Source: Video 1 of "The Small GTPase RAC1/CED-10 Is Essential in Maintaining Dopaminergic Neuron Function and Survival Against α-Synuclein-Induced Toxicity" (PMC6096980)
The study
The authors use C. elegans, a human neuroblastoma line and patient-derived neurons to ask whether RAC1 (ced-10 in the worm) matters in models of Parkinson's disease. In one worm model, human alpha-synuclein fused to YFP is made in body wall muscle.

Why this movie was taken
It appears to belong to the thrashing assay, in which worms (L4 + 5 days) are placed in a drop of M9 buffer, left for 120 s, then filmed for 1 min at 17 frames per second on a stereomicroscope (nominal 30X). Three strains were tested: wild type N2, alpha-synuclein::YFP worms (NL5901), and alpha-synuclein::YFP worms carrying the ced-10(n3246) mutation. The caption and frames do not say which strain this is; file order may suggest wild type, but this is unsure. Single grey-scale view, no fluorescent marker shown, no printed clock or scale bar. It is not known whether these 80 frames are consecutive or sampled from the recording.

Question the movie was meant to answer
How do worms of this strain move in liquid, and how often do they bend their bodies?

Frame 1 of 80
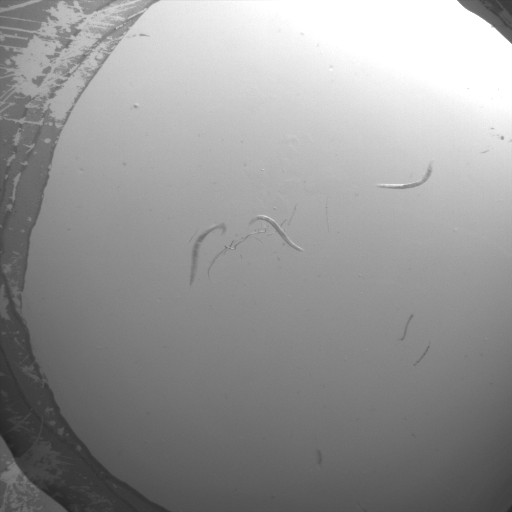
Three adult nematodes are suspended in buffer, each apparently partway through a swimming bend. A worm bends by shortening the body wall muscle along one side, dorsal or ventral, while the other side relaxes. In *C. elegans* generally, cholinergic motor neurons excite the contracting side and drive GABAergic neurons that inhibit the opposite muscle. Stretch feedback helps pass the bend along the body, and the internal pressure and elastic cuticle give the muscle something to work against. In liquid, where resistance is low, crawling's tight S-waves give way to long, C-shaped bends, repeated in healthy young adults at nearly two full cycles per second.

The assay reads this whole chain, so a slow beat could arise in neurons or muscle. Alpha-synuclein::YFP, if this strain carries it, would burden the muscle itself; the strain is not stated.

Here two adults hold a broad curve over part of the body, and the middle one hooks sharply near one end with a gentle counter-curve toward the other. Some ends are blurred, which could be rapid movement or tilt out of focus. The shorter, thinner bodies nearby are possibly larvae, offspring of these day-5 adults. Posture alone shows active-looking muscle tone; the beat rate needs later frames.

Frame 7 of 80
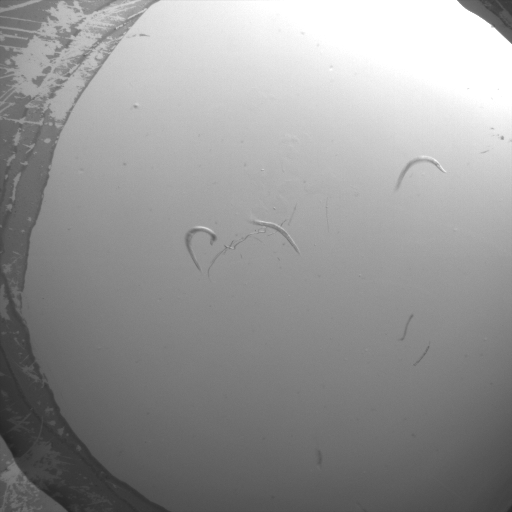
Each adult is reversing or deepening its bend, which shows that the body wall muscle on its two sides is being driven in alternation. The worm farthest from the other two goes through nearly a full half-cycle: its U-shape flattens into a shallow S, then becomes an arch of the opposite sense. One end flips first while the other still holds the old curve, so the bend travels along the body. The leading end is probably the head, as expected in forward swimming.

The middle worm's hooked end uncurls and begins to turn the other way, while the rest keeps its curve. The third worm tightens its bend, its far end swinging inward after the first has hooked. The three are out of phase, consistent with each nervous system setting its own rhythm.

If frames are consecutive at 17 per second, the half-cycle takes about 0.35 s, or roughly 1.4 cycles per second. The small bodies suggested as larvae stay still, so they may be inactive worms or debris.

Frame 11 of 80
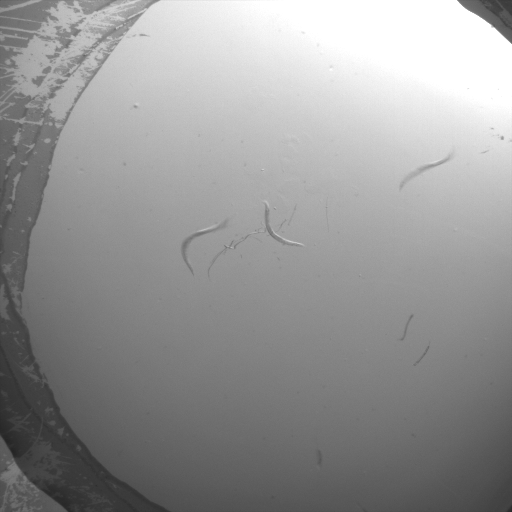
All three adults pass a fresh bend from one end toward the other, so contraction is switching sides segment by segment rather than along the whole body at once. The middle worm leads: its shallow arch straightens, its upper end swings over, and by now the opposite curve has spread through the midbody.

The two outer worms first hold or deepen their bends, then their leading ends sweep out quickly enough to blur, while the rear halves keep the old curve. The far worm is left in a shallow S, with two bend directions in one body. This pause followed by a fast reversal probably reflects stretch feedback and motor neuron switching near peak curvature, with the cuticle's elastic recoil helping; the frames cannot separate these.

In the far worm the same end leads as before, supporting it as the head. The outer two now reverse nearly together, which may be chance. Nothing yet distinguishes the strain.

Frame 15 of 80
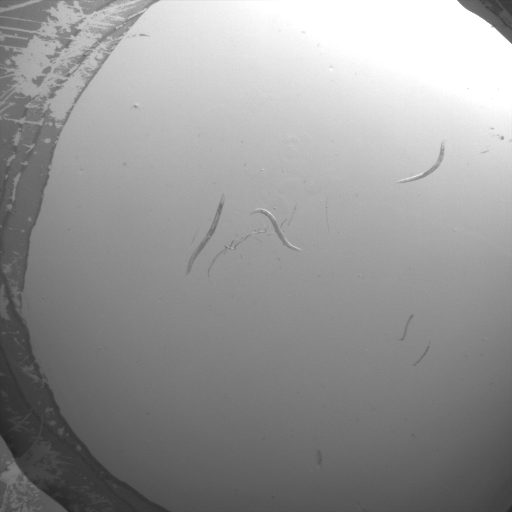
The far worm finishes reversing: its leading end curls further, the old rear bend disappears, and its body becomes one C, held almost unchanged over the last frame or two. This U-like bend resembles its starting posture, so its body wall muscle has probably completed about one dorsal-ventral cycle in 14 frames. If consecutive, that is roughly 1.2 cycles per second, a little below the earlier half-cycle estimate, though the exact phase is uncertain.

The middle worm already starts its next bend. Its upper end turns into a hook while the rear keeps the opposite curve, so a new contraction has begun before the previous one has cleared the body. The third worm's upper end sweeps round, and its old rear curve unwinds until the body is nearly straight, probably as muscle activity changes sides. A pale tip ahead of darker contents may be the pharynx before the intestine, tentatively marking that leading end as the head.

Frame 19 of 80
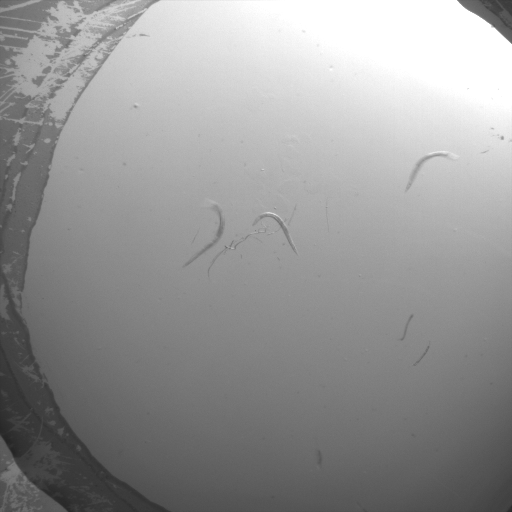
The far worm's body wall muscle switches sides again, this time quickly. The C-bend it had been holding opens, one end swings over to make a brief S, and the opposite arch then fills most of the body within four frames. Its stroke is uneven: a pause near peak curvature, then a rapid reversal. A similar arch appeared 12 frames ago, so a full cycle still works out near 1.4 per second if frames are consecutive, despite the faster turnover.

The third worm starts its next bend at the pale-tipped end, which hooks over before the curvature deepens into the midbody, while the rear stays nearly straight. This strengthens the reading of that end as the head, though motion blur may exaggerate the paleness. The middle worm changes more gradually: its hook tightens and the opposing rear curve unwinds, leaving one arch, as expected if contraction is spreading backward. All three retain bend propagation; strain remains undetermined.

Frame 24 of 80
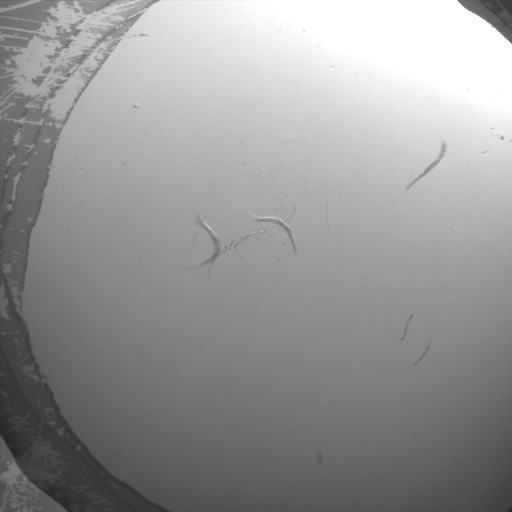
All three adults hand the contraction from one side of the body wall to the other again, and in each the reversal starts at the same end as before, probably the head. The far worm holds its arch briefly, then its leading end straightens and swings over. It passes through a shallow S, and the new bend now occupies the front while the old rear curve has nearly gone.

The third worm shows how the two phases overlap. Its bend deepens backward into a C and pauses, then the head end whips out within about one frame while the rear is still curling inward, so front and rear muscles are at different points of the cycle. This C opens away from the middle worm, whereas its last one, near frame 8, opened toward it. The middle worm again turns more gradually: its hook opens as the peak of the bend shifts toward the rear.

The outer two sweep their heads nearly together, as they did about 13 frames ago. For the far worm that interval is a full cycle, roughly 1.4 per second if frames are consecutive. For the third, which last swept out of the opposite bend, it is only half a cycle, nearer 0.6 per second. Their timing coincides without a shared rhythm.

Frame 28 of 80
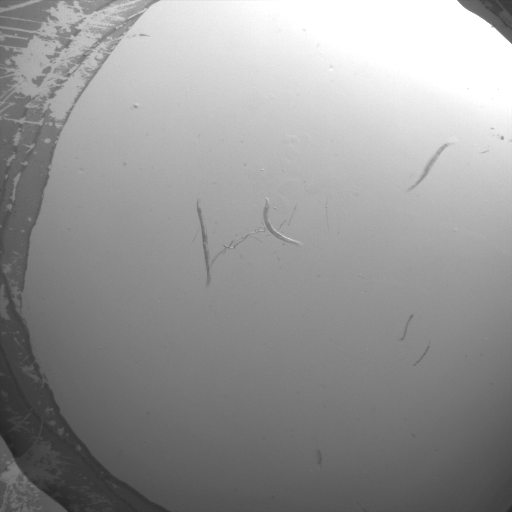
The adults are now at three points of the same cycle, and the middle worm makes the fastest switch. Its head-side bend opens first, the body passes through nearly straight at frame 26, and the opposite C spans most of its length two frames later. My earlier description of this worm as the gradual one holds only for part of its stroke: it too builds or holds a bend, then reverses quickly.

The third worm shows a bend leaving the body. Its front straightens first, the remaining curve shrinks toward the tail, and it ends almost straight, with muscle activity on its two sides probably near balance. It was last this straight about 13 frames ago, but it was then unwinding from a bend on the opposite side. The interval is therefore half a cycle, and a full one takes about twice as long, near 0.6 per second if frames are consecutive.

The far worm completes its C, keeps it for about a frame, then throws its leading end outward into an S while the rear keeps the old curve. Head-to-tail propagation remains intact in all three.

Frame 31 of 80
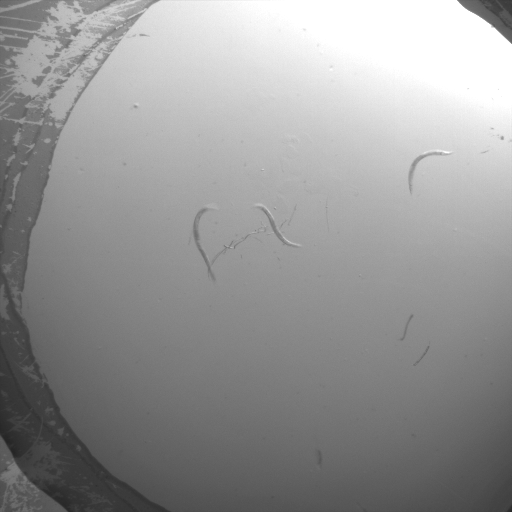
The three adults carry on the same cycle, each starting or spreading a new bend from the presumed head end. In the far worm, the new contraction moves back from the front until the shallow S becomes a single arch, with the rear half swinging round last. Its outline sharpens by frame 31, so the body is probably slowing near peak curvature. Similar arches came around frames 7 and 19. This regular 12-frame spacing, if frames are consecutive, gives about 1.4 cycles per second and suggests a steady rhythm over this short stretch.

The third worm leaves its nearly straight posture as its head end hooks over and the curve deepens into the front half. Twelve frames ago it hooked the other way, so its two muscle sides are taking turns and each stroke of this worm lasts about as long as a whole cycle of the far one. The middle worm swings its head end out of the C, while its rear keeps the old curve, so opposite muscle sides are probably active at front and back. No rhythm is visibly faltering, but this cannot identify the strain.

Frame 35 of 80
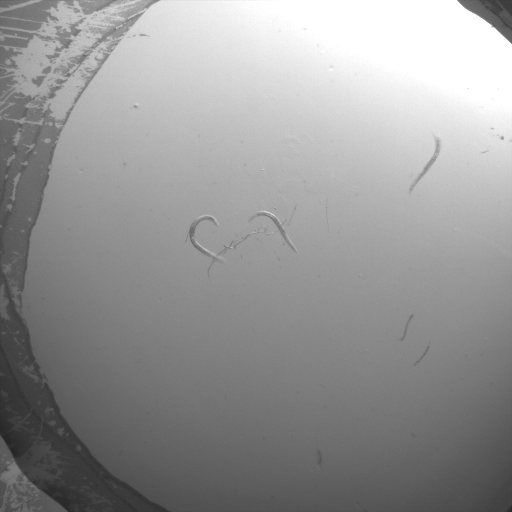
The far worm's muscle activity switches sides from the front. It holds its arch until about frame 32, then its leading end sweeps outward fast enough to blur. The body passes through a shallow S, and by frame 35 the front is hooking the opposite way while the rear is almost straight. The same pause and quick reversal followed its arches at frames 7 and 19.

The third worm spreads its head-end bend backward into a deep C, with the tail swinging in last. This C opens toward the middle worm, opposite to the one near frame 22, so the 13 frames between them make half a cycle. It was last in this posture about 28 frames ago, which gives near 0.6 cycle per second if frames are consecutive.

The middle worm builds its new bend more slowly than the far one. Its head hook deepens as the opposing rear curve unwinds, a stage it last reached some 17 frames ago, near 1.0 cycle per second. The three tempos, about 1.4, 1.0 and 0.6, may reflect individual differences in motor drive or muscle, and they rest on one or two cycles each.

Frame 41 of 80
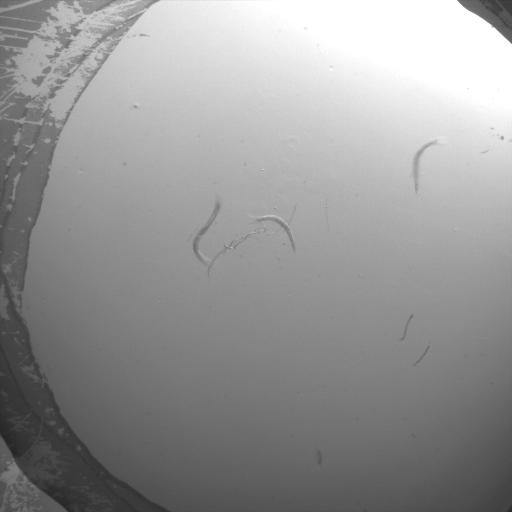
The far and third worms have drifted out of step, as expected if each nervous system paces its own body wall muscle. The far worm completes its C, holds it around frames 36-37, then swings its leading end out into an S and reaches the opposite arch by frame 41. A similar outward throw came 11-12 frames earlier, so it keeps about 1.4-1.5 cycles per second if frames are consecutive.

The third worm lingers in its deep C while its tail draws in. Its head end whips out only around frames 39-40, leaving the rear still curled. It last whipped out of a C on this side about 30 frames ago, near 0.6 cycle per second. The whip between them, near frame 24, released the opposite bend. Much of this worm's long cycle is spent building and holding deep curvature before the muscles change sides.

The middle worm shifts its bend backward, then begins to open its head hook. It did so about 17 frames ago, supporting its rate near 1.0 per second, between the other two.

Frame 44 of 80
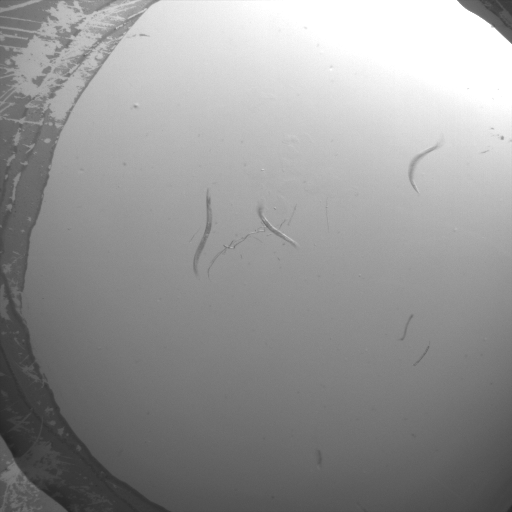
The middle worm makes its fast switch of muscle sides. Its head-side bend flattens, the body is nearly straight at frame 43, and by frame 44 the presumed head end already curves the opposite way while the rear has yet to follow. It was last this straight at frame 26, so this second measure again gives about 1.0 cycle per second if frames are consecutive, making its intermediate rate look consistent.

The third worm's old bend shrinks toward the tail, leaving the body in a faint S, almost straight. It last unwound from this side about 30 frames ago, so a full cycle still takes near 0.6 per second; the straight posture at frame 28 followed the opposite bend. A dark patch behind its pale leading tip, now less blurred, fits the front of the intestine behind the pharynx.

The far worm deepens its arch, is sharpest near frame 43, then starts to swing its head end outward. Arches at about 7, 19, 31 and 43 suggest a steady rhythm near 1.4 per second.

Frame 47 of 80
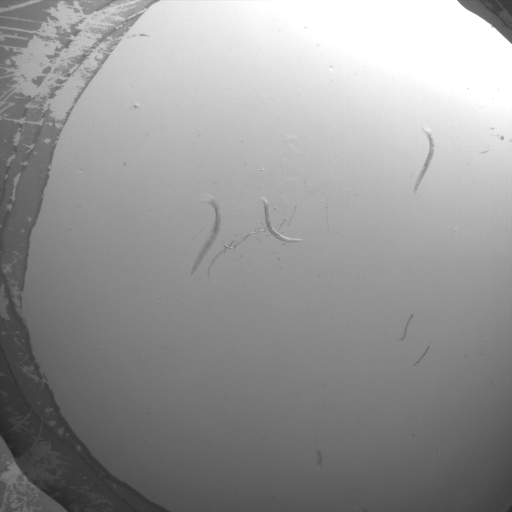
The two outer worms start a new bend almost together, their presumed head ends hooking over to the same side by frame 47 while the rear halves stay nearly straight. The far worm gets there in about three frames, unrolling its arch through a shallow S, 12 frames after the same stage, so it holds about 1.4 cycles per second if frames are consecutive. The third worm last hooked to this side about 29 frames ago, near 0.6 per second; its hook near frame 31 was to the other side. The far worm has therefore run about two and a half cycles in one of the third's, and their meeting here is a coincidence of two unrelated rhythms.

The middle worm passes its new bend backward. The peak of curvature moves from the front into the rear half, while the front straightens and its tip begins to tilt the other way, probably as muscle activity there switches sides.

With less blur, the far and middle worms also show a pale leading tip, possibly the pharynx, strengthening the head assignment.

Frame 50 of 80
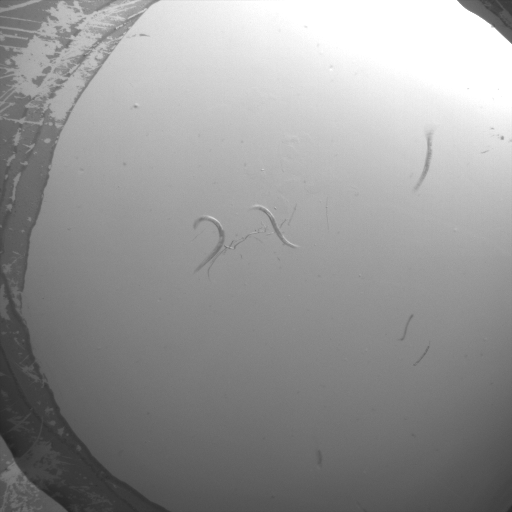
The two outer worms, which started this bend together, separate again within three frames because the far worm switches muscle sides sooner. Its head hook spreads into a moderate C, held over frames 48-49. By frame 50 the head end is sweeping outward fast enough to blur, while the rear keeps the old curve. It last made this throw some 11 frames ago, so its rate still fits about 1.4-1.5 cycles per second if frames are consecutive.

The third worm is still building. Its head end curls round and the contraction deepens into the midbody, with the tail trailing. It reaches a much tighter bend before reversing, which probably contributes to its longer cycle; whether motor drive, stretch feedback or muscle sets that depth cannot be seen.

The middle worm's head tilt becomes a hook as its opposing rear curve unwinds, leaving an S. This stage recurs after about 18 frames, between 0.9 and 1.0 per second. The difference in tempo between the three thus persists.

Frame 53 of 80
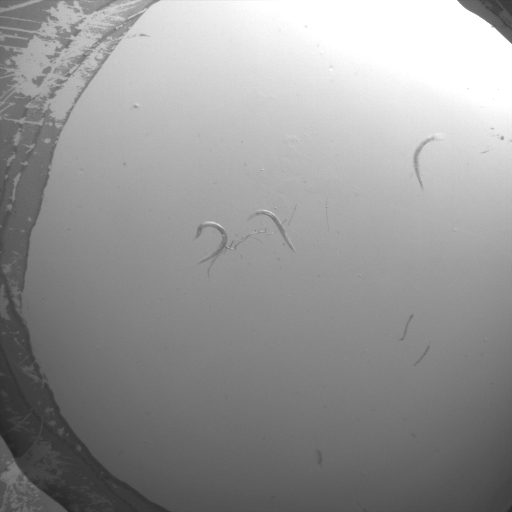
The far worm's muscle activity has changed sides along nearly its whole body, while the other two are still spreading theirs rearward. Its head end sweeps out, the body passes through a slight S at frame 51, and the rear swings round last to give the opposite arch by frame 53. It reached this stage 12 frames ago, so about 1.4 cycles per second still holds if frames are consecutive.

The third worm stays in its tightening C as the tail draws inward. Its head end remains hooked, so the front muscles have not yet visibly reversed while the bend is still reaching the rear. It lingered the same way in its last C, which opened toward the middle worm, whereas this one opens away from it. Both muscle sides therefore produce a long, deep stroke. It was last curled to this side about 30 frames ago.

The middle worm's rear curve unwinds until its tapered end, probably the tail, is straight and only the front arch remains. Similar postures near frames 19 and 35-36 keep it close to 1.0 per second. Rear muscle on the old side is probably relaxing as the new contraction arrives.

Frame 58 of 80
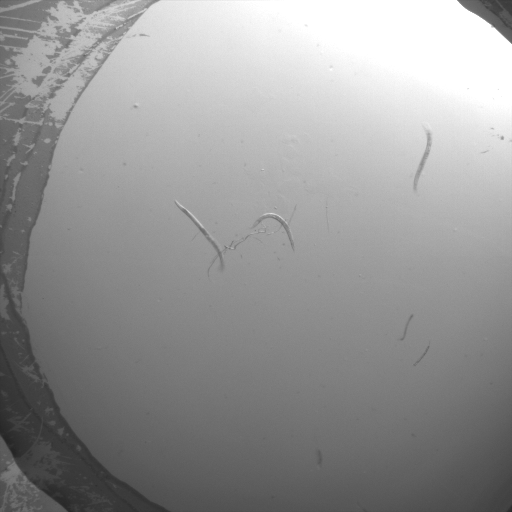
The third worm finally switches muscle sides, front first. Its head end starts to open at frame 54 and whips outward by frame 55. The old bend then shrinks into the rear, leaving the body nearly straight with only the tail still swinging at frame 58. It last whipped out of a bend on this side about 31 frames ago, near 0.55 cycle per second if frames are consecutive. Its near-straight moments, about 13, 16 and 14 frames apart, mark successive half-cycles, so the timing of single strokes varies a little around a slow rhythm rather than slowing progressively.

The far worm deepens its arch, peaking near frame 55, then sweeps its head end across and unrolls into a shallow S within about three frames. Peaks near frames 43 and 55 keep its steadier rhythm at about 1.4 per second.

The middle worm, slower than the far one, carries its arch backward: the peak shifts into the midbody and the once-straight tail swings inward, probably as rear muscle on that side takes up the contraction.

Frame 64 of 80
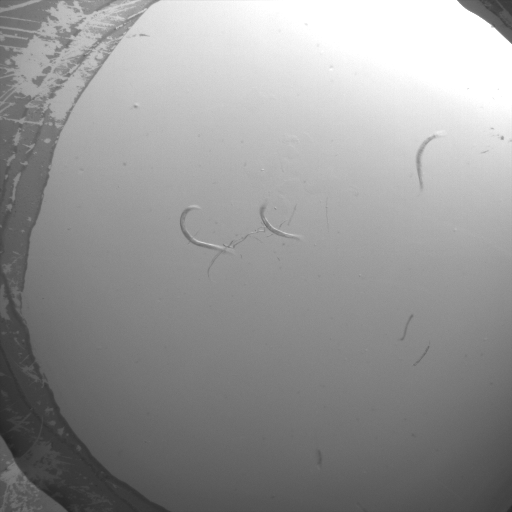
The middle worm makes the clearest switch of muscle sides. It keeps its arch until about frame 59, then its presumed head end swings up. The body passes nearly straight at frame 62, and by frame 64 the opposite C fills the front and midbody while the tail still trails. It was last this straight about 19 frames ago, after an earlier interval of about 17, so it runs at 0.9-1.0 cycle per second if frames are consecutive. Its reversal still takes only a few frames, so its slower rate than the far worm's probably comes mostly from the time spent building and holding each bend.

The far worm holds its C around frames 60-61, then throws its head end outward, 12 frames after its last throw, near 1.4 per second. The third worm, slowest of the three, leaves its straight posture as its head hooks over and contraction deepens into the midbody. It last hooked to this side about 29-30 frames ago. As it bends, its tail sweeps up to the nearby strand.

All three now bend the same way, but their different rates suggest a passing alignment rather than coordination.

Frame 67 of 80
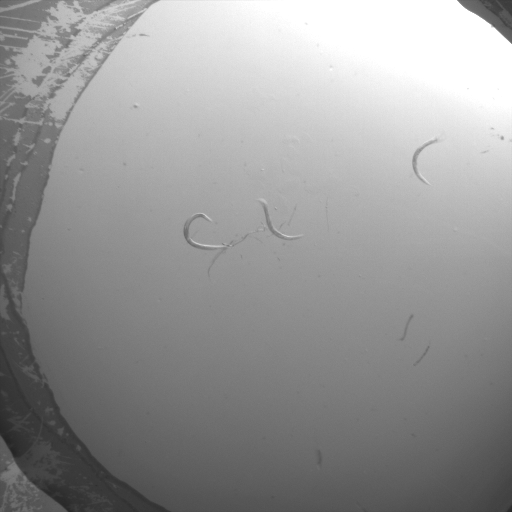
The brief alignment breaks up within three frames, as expected if each adult paces its own muscle. The middle worm switches sides at the front first: its bend moves from the midbody into the rear, the front straightens by frame 66, and the pale head tip then tilts the opposite way. Front and rear muscles are therefore probably active on opposite sides. It was last at this stage about 19-20 frames ago, near 0.9 cycle per second if frames are consecutive, consistent with its slow rhythm.

The far worm deepens its arch as the tail swings in, peaks around frame 66, then its head end blurs as it begins to sweep outward. Peaks near 43, 55 and now 66-67 preserve roughly 1.4 per second.

The third worm is still building its tight C. Its head end curls farther inward while the rear stays nearly straight, so the front muscles show no reversal yet, in keeping with its deeper, longer stroke. Its tail now pushes the nearby strand slightly aside, a contact that may add some load to this stroke.

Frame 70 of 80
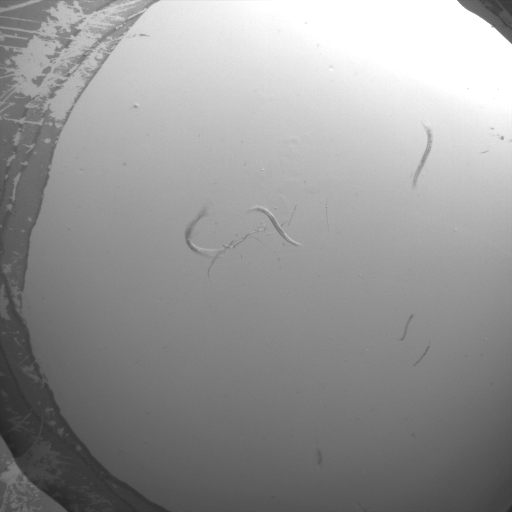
All three adults are now switching muscle sides from the front, each at a different stage. The far worm goes furthest: its arch unrolls through an S, and by frame 70 its head end hooks the opposite way while the rear is almost straight. It reached this stage at about frames 35, 47 and 58, holding near 1.4 cycles per second if frames are consecutive.

The third worm keeps its tight C through frame 68, then its head end whips outward by frame 70 while the midbody stays curved. It last whipped out of a C on this side at frames 39-40, and out of the opposite one near frame 55, so strokes of about 15 frames make a cycle of 30, near 0.6 per second. Its tail blurs too, probably because a free body in fluid pivots against the head's sweep. The strand that the tail had pushed aside settles back as the tail leaves, so the contact does not look like a firm attachment.

The middle worm's head tilt becomes a hook as its rear curve unwinds, about 19-20 frames after the same stage, against 18 before. Its cycle may be lengthening slightly, by longer bend-building or ordinary variation; too few cycles separate these.

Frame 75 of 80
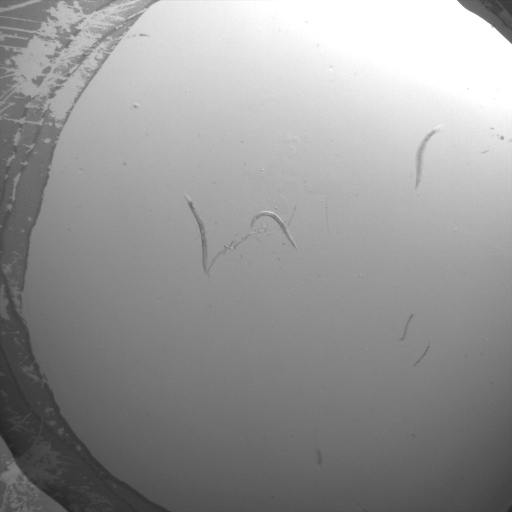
The third worm releases its deep bend from head to tail and begins the next one on the other side, so far only weakly. Its head end finishes whipping out, the curve drains into the rear, and by frame 73 the body is nearly straight, about 29-30 frames after it last unwound from this side. A faint curve of the opposite sense then lies along the front and midbody. The same weak start followed its release near frame 44 and grew into a C as deep as those on the other side, so contraction on its two sides looks roughly balanced. This worm seems to pause between strokes as well as at their peaks.

The far worm holds a moderate C around frames 71-72, then throws its head out through an S, with the opposite arch already filling its front. That is about 12 frames after its last throw, still near 1.4 cycles per second if frames are consecutive.

The middle worm's hook tightens as its rear straightens, a stage last reached about 21-22 frames ago versus roughly 17-18 before, supporting a modest lengthening of its cycle.

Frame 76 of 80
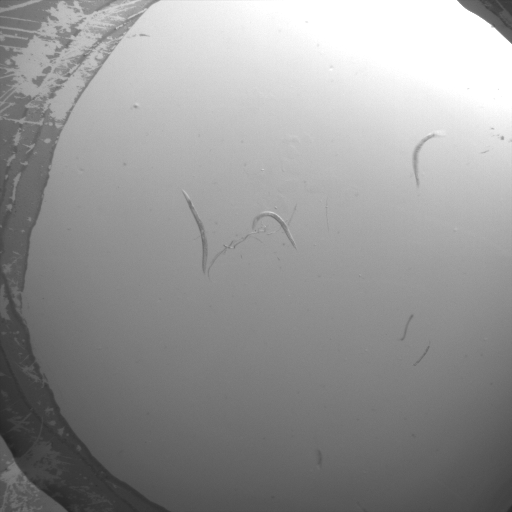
The far worm is the only adult clearly advancing its stroke over this single frame step. The contraction that had filled its front moves back into the midbody: the arch deepens, the head end bends further over and the tail begins to swing in. It last reached this stage about 12 frames ago, in keeping with its steady rhythm.

The middle worm holds its head-side arch almost unchanged, its rear still straight. A slight inward turn of the head tip suggests that the front muscles have not yet begun to release. This agrees with its slower cycle being spent mostly building and holding the bend.

The third worm stays nearly straight, with one faint curve along its body. The curve is opposite to the C it has just left, so this is probably the low-tension interval between its two strokes, when neither muscle side dominates strongly. Its tail now appears slightly clear of the nearby strand, which agrees with the earlier contact being passing rather than a tether, though the gap is small.

